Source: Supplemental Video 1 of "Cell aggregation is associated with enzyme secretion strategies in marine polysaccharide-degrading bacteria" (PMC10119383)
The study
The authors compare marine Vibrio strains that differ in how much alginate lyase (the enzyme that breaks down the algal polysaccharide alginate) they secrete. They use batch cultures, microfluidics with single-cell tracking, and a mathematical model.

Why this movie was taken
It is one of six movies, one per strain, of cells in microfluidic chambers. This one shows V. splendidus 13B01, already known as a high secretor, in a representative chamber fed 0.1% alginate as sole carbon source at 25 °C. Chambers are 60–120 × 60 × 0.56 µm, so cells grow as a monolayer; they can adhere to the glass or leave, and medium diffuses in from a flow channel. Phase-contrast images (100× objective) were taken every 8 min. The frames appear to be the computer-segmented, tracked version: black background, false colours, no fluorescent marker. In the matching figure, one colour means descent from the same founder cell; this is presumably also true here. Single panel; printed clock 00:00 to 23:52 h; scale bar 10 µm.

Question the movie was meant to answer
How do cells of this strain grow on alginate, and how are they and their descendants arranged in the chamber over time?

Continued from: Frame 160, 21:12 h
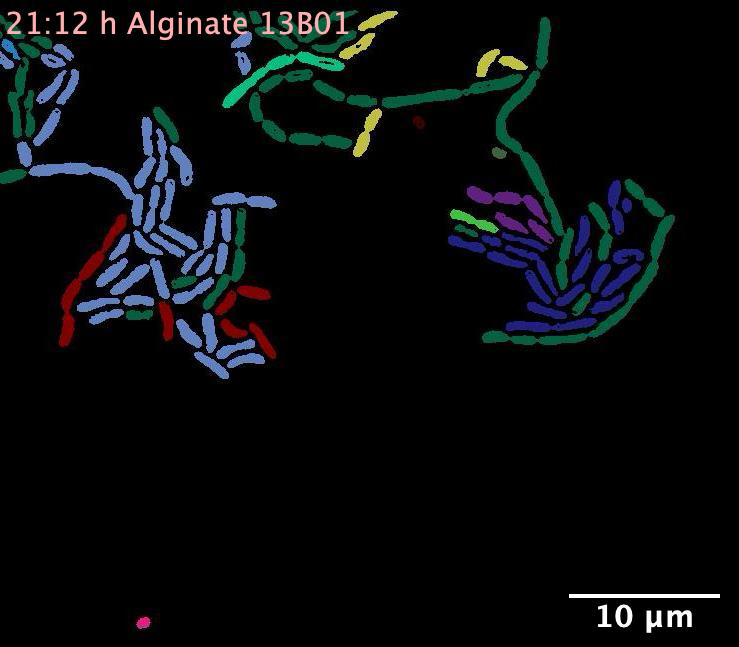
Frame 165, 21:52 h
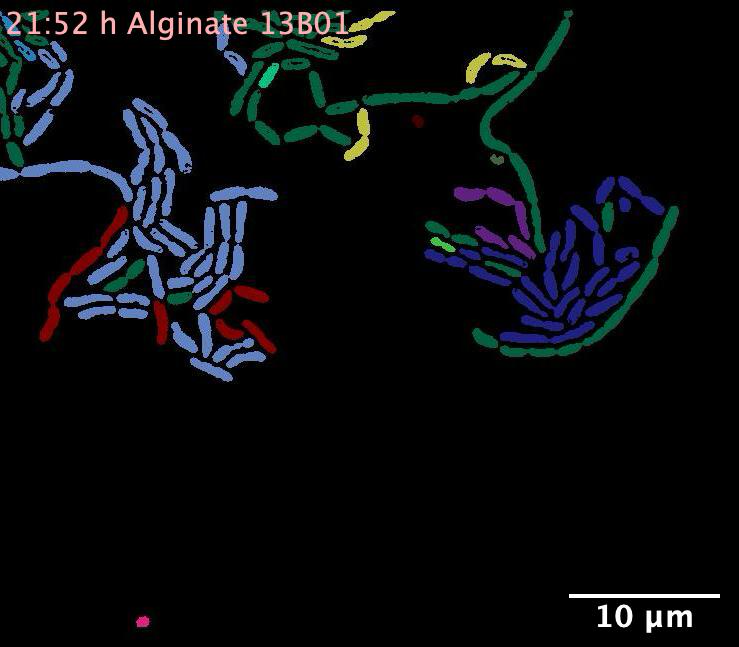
The rods keep growing slowly and retaining their daughters, and the linked groups now increasingly buckle and wedge one another apart. The central cluster's outer chain lengthens by about 9% in 40 minutes and the tie chain by roughly 13%, so doubling still takes about 4-5 h. The slowdown persists without clearly deepening, which fits a reduced but continuing supply of alginate products. Neither cluster visibly sheds cells.

The tie chain drives its loop end about 1.2 µm inward, but the far side, moving before, now barely shifts. The loop therefore narrows and its rods turn more steeply, perhaps because cells beyond it resist.

The edge chain bows further, and its free part swings about 1.5 µm, mostly after 21:28. Its inner end slips from end-to-end contact to lie beside a flank rod, while the adjoining fan of rods spreads up to 1.6 µm outward; the chain probably acts as a wedge. The bridge similarly pushes the upper group about 0.6 µm. Under the flank cluster, the outer arm stops advancing and its last rod tilts inward.

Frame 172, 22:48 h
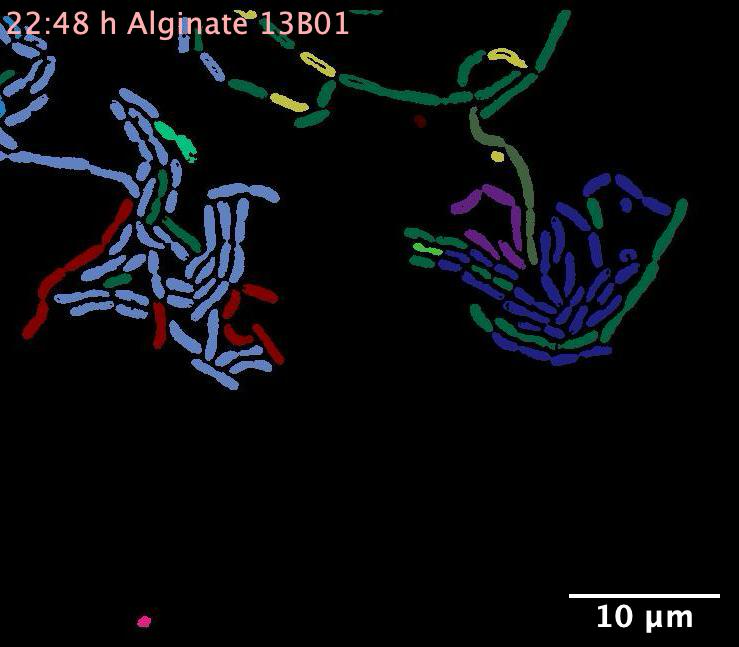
The edge loop is coming apart while both clusters keep growing slowly. Its outer row loses a rod by 22:40. By 22:48 several rods of its inner and upper rows are gone, and the remaining chain lies up to 2 µm farther in. Growth cannot do this in minutes, so weakly held cells probably detached or slid beyond the view, though the clock hides some.

The bridge stays arched until about 22:32, then straightens by 22:40-22:48 as the upper group shifts outward by over 1 µm. That group probably yielded, relieving compression or pulling on the bridge; flow could explain both moves.

The outer chain lengthens about 10% in 56 minutes and the tie chain about 15%, so the slowdown persists. Pushing also continues: the edge chain's bend tightens into a kink, and the flank fan spreads another 1.4 µm. Beneath the flank cluster, a joint in the outer arm slips until the two ends overlap, showing again that pole contacts hold only up to a limit.

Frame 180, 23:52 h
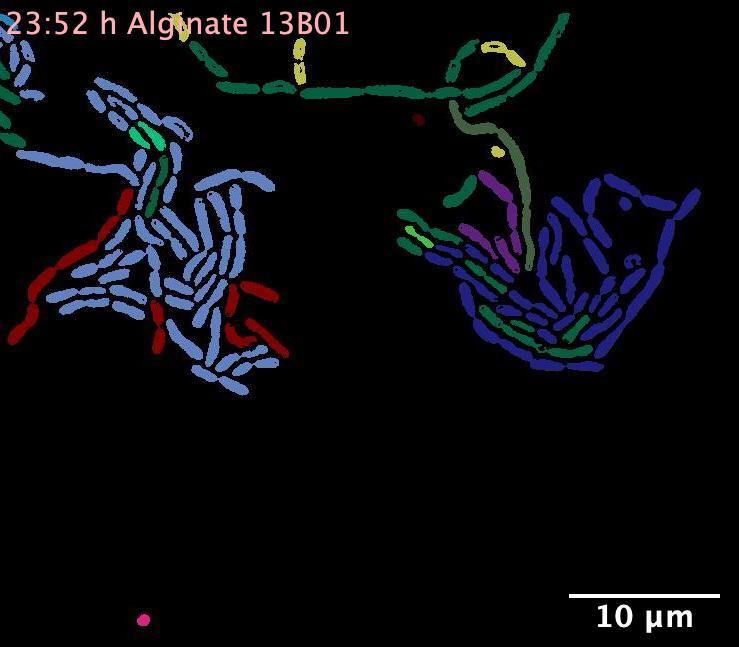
By the end of the movie, *V. splendidus* 13B01 is growing slowly in two cohesive clusters that still keep their daughters, while weakly held linkages fail. The central outer chain lengthens about 11% in 64 minutes, the flank's outer side nearly 20%. That implies roughly 4-7 h per doubling, so supply of alginate products is probably reduced or uneven.

The loop's folded corner flattens into line with the tie chain by about 23:20, apparently losing a short rod. The upper group loses or displaces several rods, leaving the bridge with a free end by 23:44; growth is too slow for this, so detachment or flow is likely.

The flank gives way suddenly: between 23:44 and 23:52 one joint in its inner chain parts and the outer side's end rod kinks outward where another chain now abuts it. Slow elongation probably builds stress that polar contacts release abruptly. Beneath, the outer row meets a rod previously aligned with the inner row, so polar partners can change.

Over the day, scattered, dispersing founders gave way to daughter-retaining clusters, though switched labels leave their clonality uncertain.

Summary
*V. splendidus* 13B01 grows on alginate, which vibrios are known to cut outside the cell with secreted lyases before importing the fragments (PMC13390454). The movie shows the growth, not the enzyme or sugars. About ten scattered objects are present at 00:00. An isolated founder elongates by 00:32 and is two cells by 02:48, so settled neighbours were not needed, although lyase from other cells could have helped. Until about 11 h its lineage divides roughly every two hours, but many daughters leave and other cells settle.

From about 13 h settled rods mostly keep their daughters. The central cluster goes from 11 rods at 12:40 to about 21 by 14:56 and 40 by 18:32; the flank cluster from 8 to 16 to 31. Biomass rises more slowly than these counts: doubling takes about 2.7 h in the flank group at 11–12:40, about 4 h in the clusters at 13–18:30, and about 6 h in the central cluster's outer chain from about 19:00 to the end. Growth is uneven; rods near the chamber edge still double in about 2.5 h until 20:24. Pole-linked chains lengthen, fold and join groups. Late on, linkages at the cluster margins slip or break (22:48–23:52), but both clusters persist.

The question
Partly answered. The cells first grow while dispersing, then form loose, branching clusters of end-to-end chains with open voids, leaving much of the chamber empty. The frames at 00:00 and 11:12 show the sparse start and early grouping; 17:12, 20:24 and 23:52 show expanding clusters. Divisions followed by retention, especially at 12:40–14:56, show that many descendants stay beside their kin. Whether each cluster is one clone is unclear: cells also immigrate, groups merge, and labels switch between cells or are shared by separate groups. The loose structure fits published flask aggregates of 13B01, which were looser than those of the weaker secretor 12B01 (PMC6792450). In the paper's movie of 12B01 the cells do fill much of the chamber, but that chamber starts with several times more cells, so these two chambers alone cannot tie the arrangement to lyase secretion.

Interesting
1. Retention and slower growth begin together, at about 11–14 h. In *V. cyclitrophicus*, digested alginate makes cells motile and disperses groups (PMC11493405), so scarcer products might favour staying here; stickier cells might instead simply accumulate. I am fairly sure of the timing in this chamber, not the cause. Test: flagellar and adhesin reporters, non-motile mutants, and a switch to pre-digested alginate.

2. Growth slows in steps, even in chains bordering open medium and in a lone rod at 10–12 h, so crowding alone is unlikely. The edge loop stays fast longer, so a local shortage may come before a wider one, or cell physiology may change. I am confident of the slowdown, unsure of the cause. Test: change flow or alginate concentration late, or add oligosaccharides or purified lyase, while measuring single-cell elongation.

3. Poles act as hinges that fold, slip and exchange partners. Exchange favours adhesive poles over incomplete separation alone, though both may contribute. I am confident of the folding, less so of the mechanism. Test: membrane dye with photobleaching to detect shared cytoplasm or envelope, mutants in adhesins or daughter separation, and two differently labelled strains mixed to see whether non-sisters join.

